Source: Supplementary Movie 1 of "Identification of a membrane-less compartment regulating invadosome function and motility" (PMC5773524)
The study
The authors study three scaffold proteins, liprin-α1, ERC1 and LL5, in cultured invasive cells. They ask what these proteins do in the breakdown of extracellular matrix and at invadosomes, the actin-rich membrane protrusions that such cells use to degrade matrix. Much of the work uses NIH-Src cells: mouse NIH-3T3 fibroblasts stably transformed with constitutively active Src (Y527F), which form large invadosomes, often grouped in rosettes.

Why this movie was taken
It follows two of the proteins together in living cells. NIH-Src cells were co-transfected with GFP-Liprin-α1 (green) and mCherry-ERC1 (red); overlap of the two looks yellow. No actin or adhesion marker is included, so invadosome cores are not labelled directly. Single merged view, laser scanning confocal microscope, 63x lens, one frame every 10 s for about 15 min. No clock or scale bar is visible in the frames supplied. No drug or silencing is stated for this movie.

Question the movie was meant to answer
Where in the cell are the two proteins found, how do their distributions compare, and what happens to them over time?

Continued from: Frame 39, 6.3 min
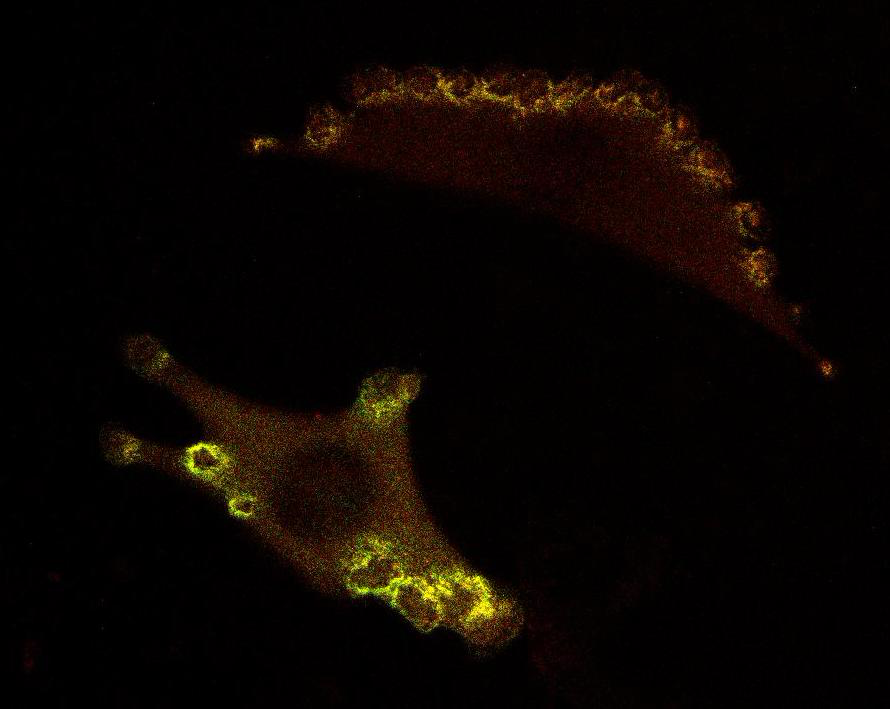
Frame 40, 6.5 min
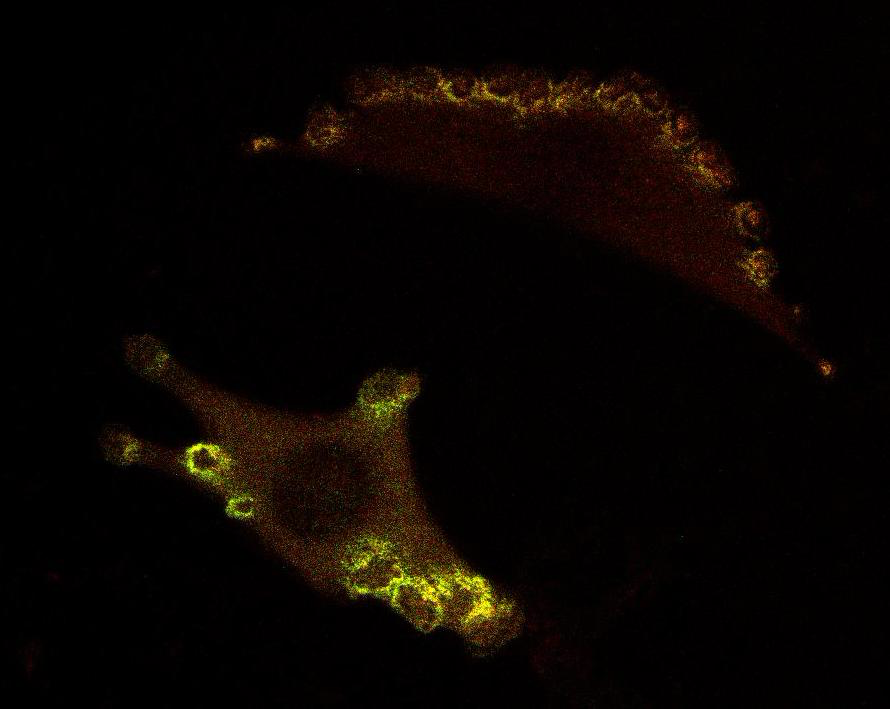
Both cells hold their scaffold assemblies in place over these ten seconds. Liprin-α1 and ERC1 still line the larger flank ring and divide the joined cluster into the same hollows. The small ring stays extended toward the cell edge, so that spreading was not a single-frame flicker. Its rim is weaker on the side facing the cell body, but similar fraying has reversed before, so this is not yet opening or disassembly.

In the crescent cell, the scalloped band along the main row persists. The last two far loops show a rim around a central spot, so scaffold still occupies both their borders and their interiors.

In the lower cell's upper protrusion, both proteins border a weaker interior along its base and one side, while the opposite corner of the tip looks relatively ERC1-rich. A hollow may be forming there, but similar outlines have faded before.

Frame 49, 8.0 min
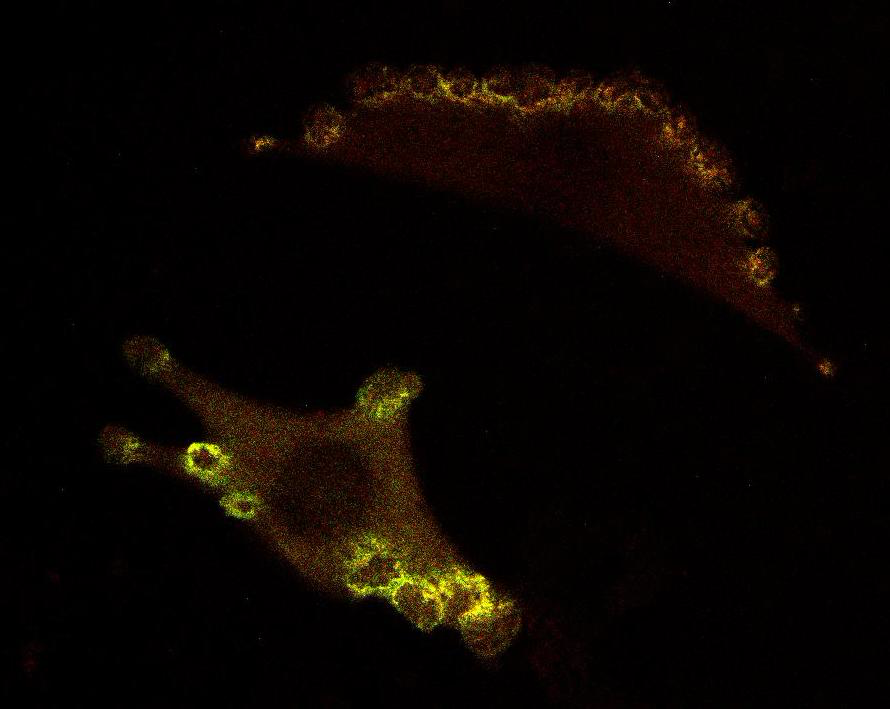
The lower cell is slowly reshaping its smaller flank assembly while keeping the others in place. Liprin-α1 and ERC1 go on spreading from the ring into a broader, fuzzier patch, its weak centre still visible and its outer margin nearer the cell edge. The rim facing the cell body is continuous again, so its earlier weakness was not disassembly. A presumed rosette may be widening there, but the hollow itself barely enlarges, so scaffold spreading around the rim fits as well.

In the joined cluster, the middle hollow's edge-facing rim starts to weaken relative to its interior. At this cell's far end, the lobe beyond the cluster becomes rounder, with a faint shared border around a weaker interior. The scaffold may be outlining another hollow, although a focus change could also reveal it. The upper protrusion remains irregular, without a settled hollow.

In the crescent cell, the inner scalloped border becomes slightly narrower, by about a fourteenth, as both proteins gather at the bases of the loops. Some spots nearer the bend lose distinctness, so interior scaffold may rearrange there without loss of the loops.

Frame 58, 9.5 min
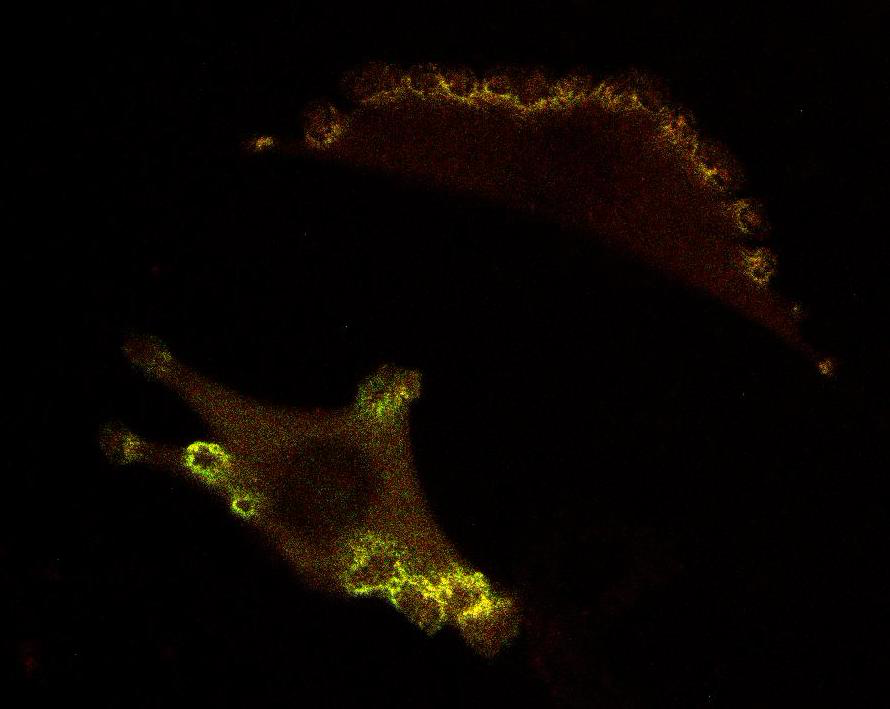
The lower cell is gathering scaffold back around its small flank ring while the larger one holds. Liprin-α1 and ERC1 leave the fuzzy surround on the cell-edge side, and the small assembly tightens into a compact, sharply rimmed ring with a somewhat smaller hollow, mostly by about 9.0 min. Its earlier broadening was therefore transient scaffold spreading rather than lasting rosette growth. The larger ring's hollow stays much the same size, with a slightly thinner bright rim. A change confined to one of two close neighbours argues against focus alone and suggests local control, perhaps by each presumed rosette's actin core.

In the joined cluster, the walls between hollows persist, but the middle hollow's edge-facing rim fades almost to the level of its interior, and grainy scaffold partly fills the last hollow. The far lobe loses its faint border.

In the crescent cell, the oval shoulder lobe bulges outward while its scaffold withdraws to the inner wall, and the inner scalloped border stays continuous. Scaffold facing the cell body appears more persistent at these sites than scaffold at the cell edge, although membrane lifting could exaggerate this. The upper protrusion's band grows more diffuse, with no stable hollow.

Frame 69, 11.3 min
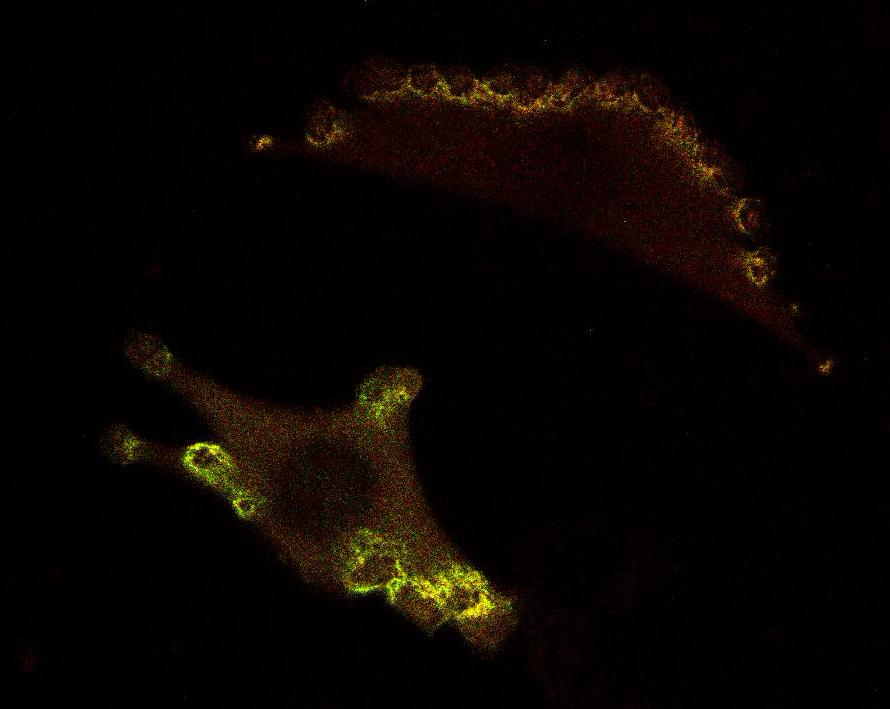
The lower cell is spreading scaffold from its larger flank ring toward the small one. Liprin-α1 and ERC1 extend diffusely into the space between them, building a bridge as the larger ring's bright rim dims slightly. The larger hollow widens modestly by about 10 min and then roughly keeps that size. The small ring does not broaden again: it stays compact, with a smaller hollow and a dimmer rim. Scaffold may thus be moving out of the larger rim along the membrane, although supply from the cytoplasmic pool would look the same.

In the joined cluster, the middle hollow loses its edge-facing rim, mostly by about 10 min, leaving a short spur at the wall it shares with the first hollow. This hollow is now open toward the cell edge, so part of a presumed rosette's border has gone. The first hollow does the reverse: its inward rim becomes more diffuse while its edge-facing rim stays distinct. Persistence therefore does not simply depend on facing the cell body.

The crescent cell's inner border rises into clearer walls between neighbouring loops. Its last far loop shows a weaker centre inside a rim, while the interior spot of the second-to-last loop fades further. The lower cell's upper protrusion rounds at its tip, still without a closed ring.

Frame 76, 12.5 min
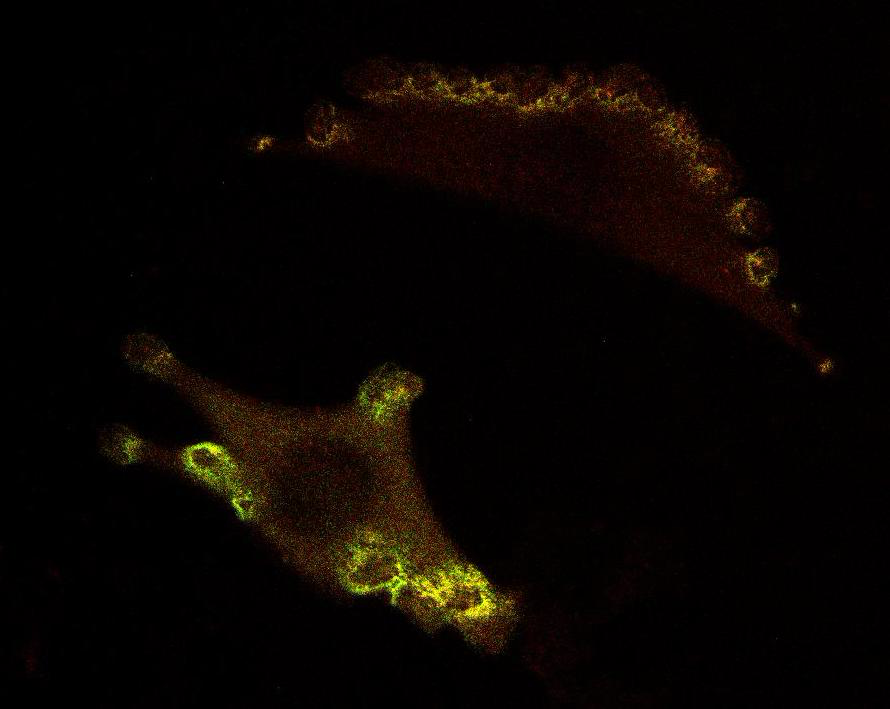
The lower cell continues to redistribute scaffold from its larger flank ring into the bridge toward the small one. Liprin-α1 and ERC1 thin along the larger ring's bright rim, most of all on the side facing its neighbour, while the whole assembly lengthens in that direction around a hollow of much the same size. The small ring turns angular rather than tighter: its hollow and rim brightness stay the same, and its side facing the cell body weakens. The assemblies are becoming linked by diffuse scaffold while each keeps its own hollow, which suggests that the presumed cores remain separate.

In the joined cluster, the first hollow's outline looks somewhat rounder, but its area is unchanged, so this is not contraction. The middle hollow stays without an edge-facing rim.

In the crescent cell, walls between loops along the main row become grainy again, so their sharpening was reversible. The second-to-last far loop changes from a bright inner arc to a dimmer, rounder outline, while the last keeps its rim and weak centre. The lower cell's upper protrusion still has no closed ring.

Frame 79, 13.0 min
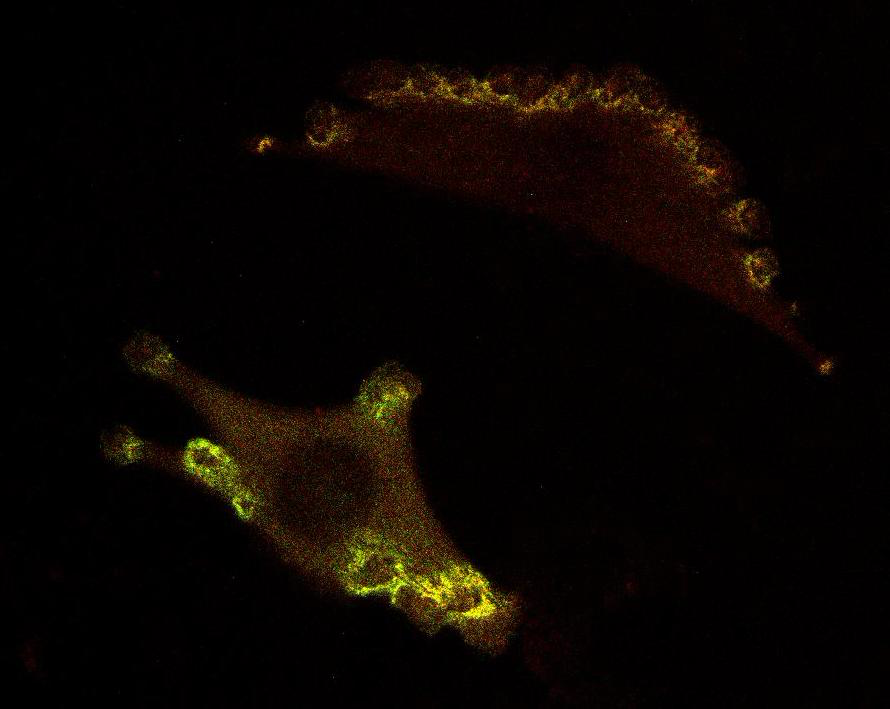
The lower cell's scaffold is spreading around several assemblies, with no ring dismantled. At the larger flank ring, liprin-α1 and ERC1 go from a sharp rim to a thicker, grainier one around a narrower weak centre, mainly by 12.8 min, so its earlier widening is partly reversing. The presumed rosette's core may be shrinking, but scaffold moving inward over an unchanged core would look the same. The small ring keeps its hollow and is only slightly less crisp, with the bridge between the neighbours still present.

In the joined cluster, the first hollow's inward rim blurs and its interior becomes grainier, while its edge-facing rim stays distinct and its size does not change. The middle hollow remains open toward the cell edge.

The crescent cell's inner scalloped border looks slightly more continuous as the lower cell's rims blur, so a small focus tilt may contribute. Its far loops and the lower cell's upper protrusion show no lasting change.

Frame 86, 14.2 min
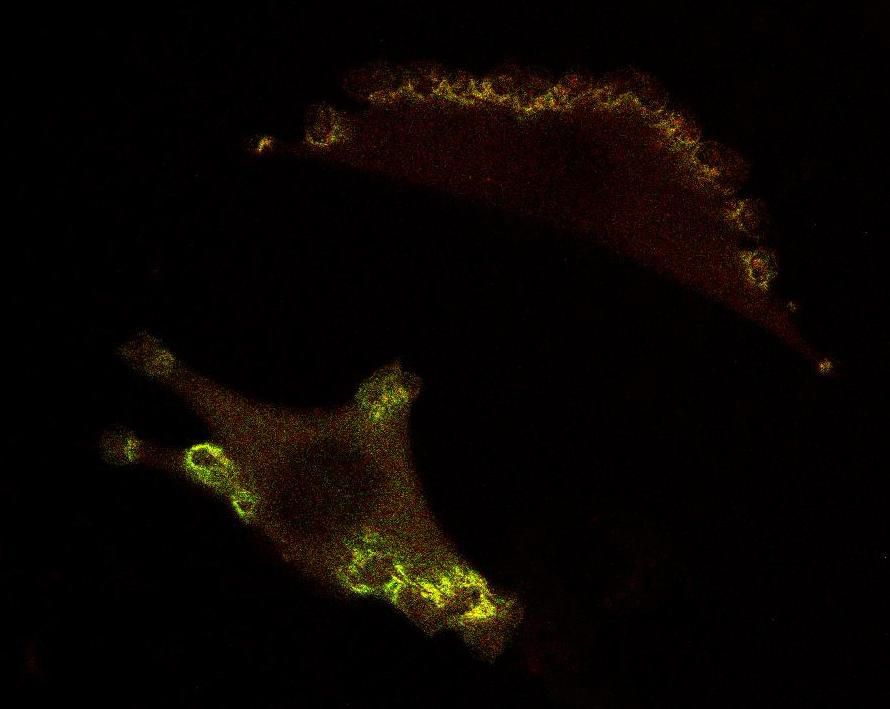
The lower cell is concentrating scaffold back into the rim of its larger flank ring. Liprin-α1 and ERC1 go from a thick, grainy border to a brighter, sharper rim, by about a tenth and mostly by 13.7 min, including a new stretch of rim between the hollow and the bridge. The hollow itself keeps its size, and the diffuse tail toward the small ring remains. Scaffold has re-condensed around a presumed core without the core's space visibly shrinking, though an actin marker would be needed to know. The small ring keeps its angular shape and its hollow.

In the joined cluster, the thin walls between hollows remain and the last hollow's centre darkens slightly. The first hollow's inward rim and the last hollow's rim look fragmented at the end, but the whole lower cell is dimmer at that moment, so this is not clear breakdown. The upper protrusion's rounded tip becomes narrow and pointed, so its membrane is remodelling without a ring forming.

In the crescent cell, the scalloped border sharpens. The last far loop again shows a spot within its weak centre, so interior scaffold is not permanently lost there. The shoulder lobe now shows a weak hollow beside its bright inner wall, with only a faint outer edge.

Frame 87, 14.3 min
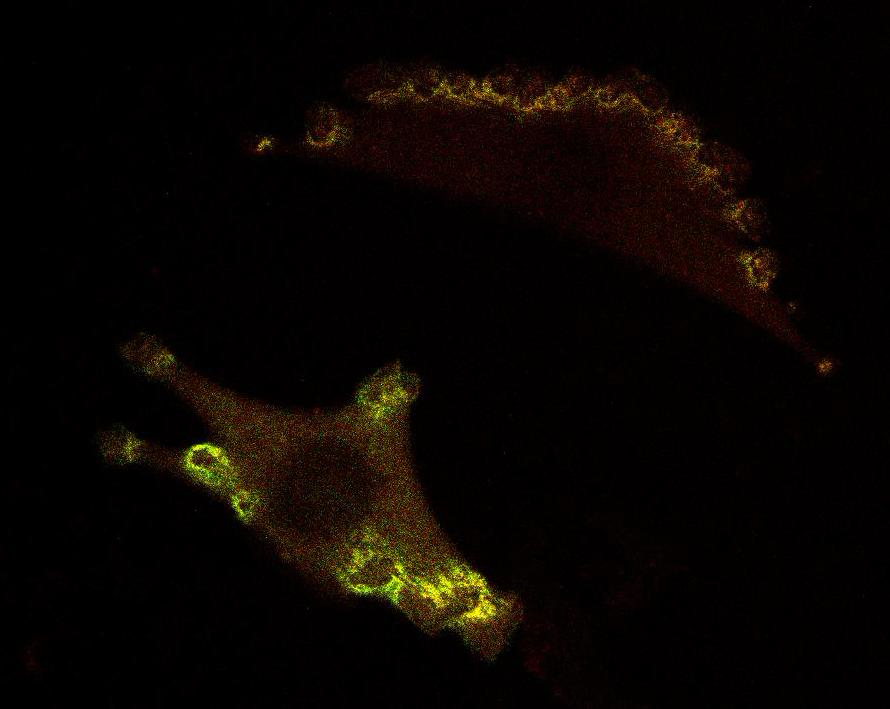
The lower cell keeps its scaffold condensed in the rim of its larger flank ring. Liprin-α1 and ERC1 still form a bright border around the hollow, and the diffuse tail toward the small ring remains, so the re-condensation was not a momentary fluctuation. The hollow is no smaller, which gives no sign that a presumed core has shrunk. The small ring is a little grainier, within its usual flicker.

In the joined cluster, the first hollow keeps a continuous edge-facing rim and a patchy inward one, without further breakdown. The fine walls between later hollows look thicker and softer, but the whole lower cell brightens in these ten seconds as the crescent cell dims, so a slight focus tilt explains this better than recruitment.

The crescent cell's scalloped border persists, as does the weak hollow in its shoulder lobe. The last far loop's spot is less distinct, in line with the general dimming of that cell. The lower cell's upper protrusion stays pointed, with no closed ring.

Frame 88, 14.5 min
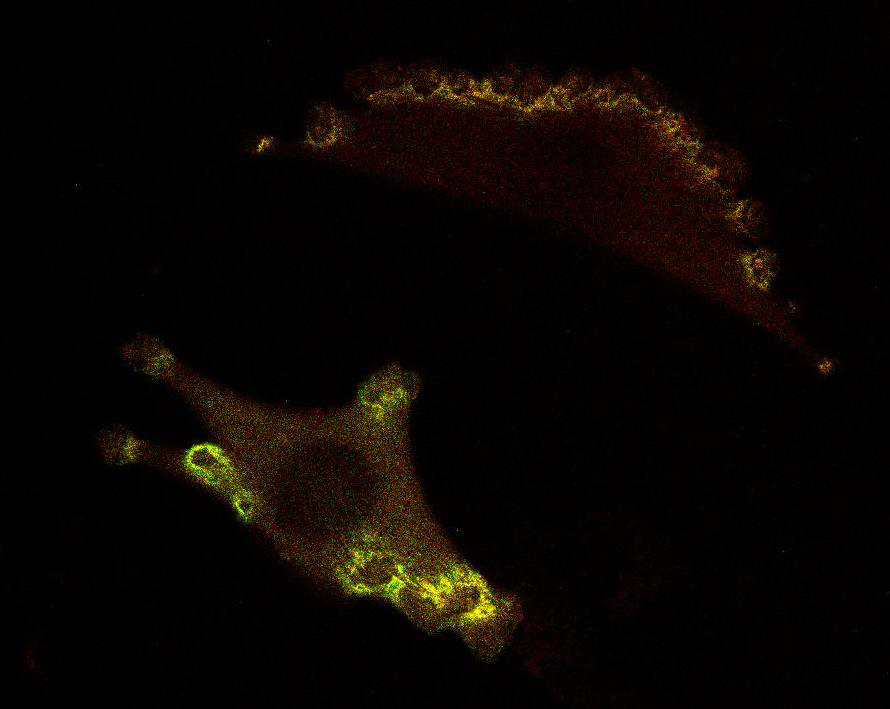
Both cells keep their scaffold layout over these ten seconds, with liprin-α1 and ERC1 still together at the same assemblies. In the lower cell, the larger flank ring keeps its re-condensed rim around a hollow of unchanged size, and its diffuse tail still reaches toward the small ring, so this arrangement has now lasted most of a minute. If a presumed core lies in the hollow, it has probably outlasted the spreading and return of its scaffold, although the core itself is unseen. The small ring is crisp again, confirming that its graininess was flicker. In the joined cluster, the last hollow keeps a clear rim around its weak centre, so its apparent fragmentation was not lasting, while the middle hollow still lacks its edge-facing rim.

In the crescent cell, the scalloped inner border persists. The shoulder lobe keeps its bright inner wall and weak hollow, with no outer rim standing out, so it has not closed into a ring. A spot is visible once more inside the last far loop, so its dimming was not lasting loss. The lower cell's upper protrusion has a blunter tip, without a closed ring.

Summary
Liprin-α1 and ERC1 form shared cortical scaffolds bordering hollows, presumably invadosome rosettes, and remodel these borders over minutes while both cells stay almost stationary. At 0 min they line two flank rings and a joined cluster in the lower cell, and a row of loops along the crescent cell's convex edge. The larger flank hollow widens by about a quarter by 3.5 min and returns to its starting size by about 5.5 min. From about 9.5 min scaffold spreads from its dimming rim into a bridge toward the small ring, then re-condenses in the rim by 13.7 min while the bridge stays. The small ring's hollow also widens early; its scaffold spreads toward the cell edge from about 6 min and is compact again by 9.5 min. In the cluster, the middle hollow loses its edge-facing rim, mostly by 10 min, and does not regain it, while walls between hollows largely persist. In the crescent cell, loops near the bend lose much of their central spots, and scaffold gathers in a scalloped border facing the cell body. Neighbouring assemblies sometimes change together and sometimes separately, suggesting some local control; brief focus shifts add flicker.

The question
The movie answers this partly. It clearly shows both proteins concentrated at rims around peripheral hollows, at walls between them and at protrusion tips (0.0, 3.8 and 5.7 min). Their signals rise and fall together closely across each cell at all times. The overlap is not complete: the cytoplasm holds a diffuse pool richer in ERC1 than the rims, about twofold in the lower cell and more in the crescent cell. Unequal expression or display scaling could explain part of that. Over time the proteins rearrange together within lasting assemblies (compare 0.0, 3.5, 8.0, 11.3 and 14.5 min), with no consistent lag evident at ten-second sampling. The cytoplasmic ERC1 signal falls by about a tenth, probably by bleaching. This movie cannot show where the proteins lie relative to actin cores. In the study's companion recording of other NIH-Src cells, ERC1 avoids the cores and lies mostly on their cell-body side, with a weaker pool inside the rosette, which fits the borders and spots seen here. Direct binding and molecular exchange remain untested.

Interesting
First, the larger ring loses scaffold to a bridge and then re-condenses around a hollow of nearly constant size (9.5 to 14.5 min), and the small ring spreads and tightens once (6.3 to 9.5 min). The presumed cores may outlast changes in their scaffold. Confidence is moderate, because the cores are unseen; actin co-imaging in z-stacks, with FRAP of each scaffold for exchange, would test it.

Second, the middle hollow of the cluster opens toward the cell edge while its inner walls remain (8.0 versus 11.3 and 14.5 min), and crescent-cell scaffold gathers on the side facing the cell body. This could mark sites for vesicle delivery behind invasive structures, or part of a rosette may have dissolved. I am fairly sure of the change, less so of its cause; actin, membrane and vesicle markers would test it.

Third, central spots inside two crescent-cell loops fade over the movie (0.0, 4.8 and 11.3 min), the one in the second-to-last far loop by more than half, much more than the cytoplasm does. They contain both proteins, with only a modest ERC1 excess over the nearby band. They could be scaffold enclosed by a ring of cores or a membrane fold. I am fairly sure of the fading, but not of what the spots are; endogenous staining with actin and a membrane marker would distinguish these.

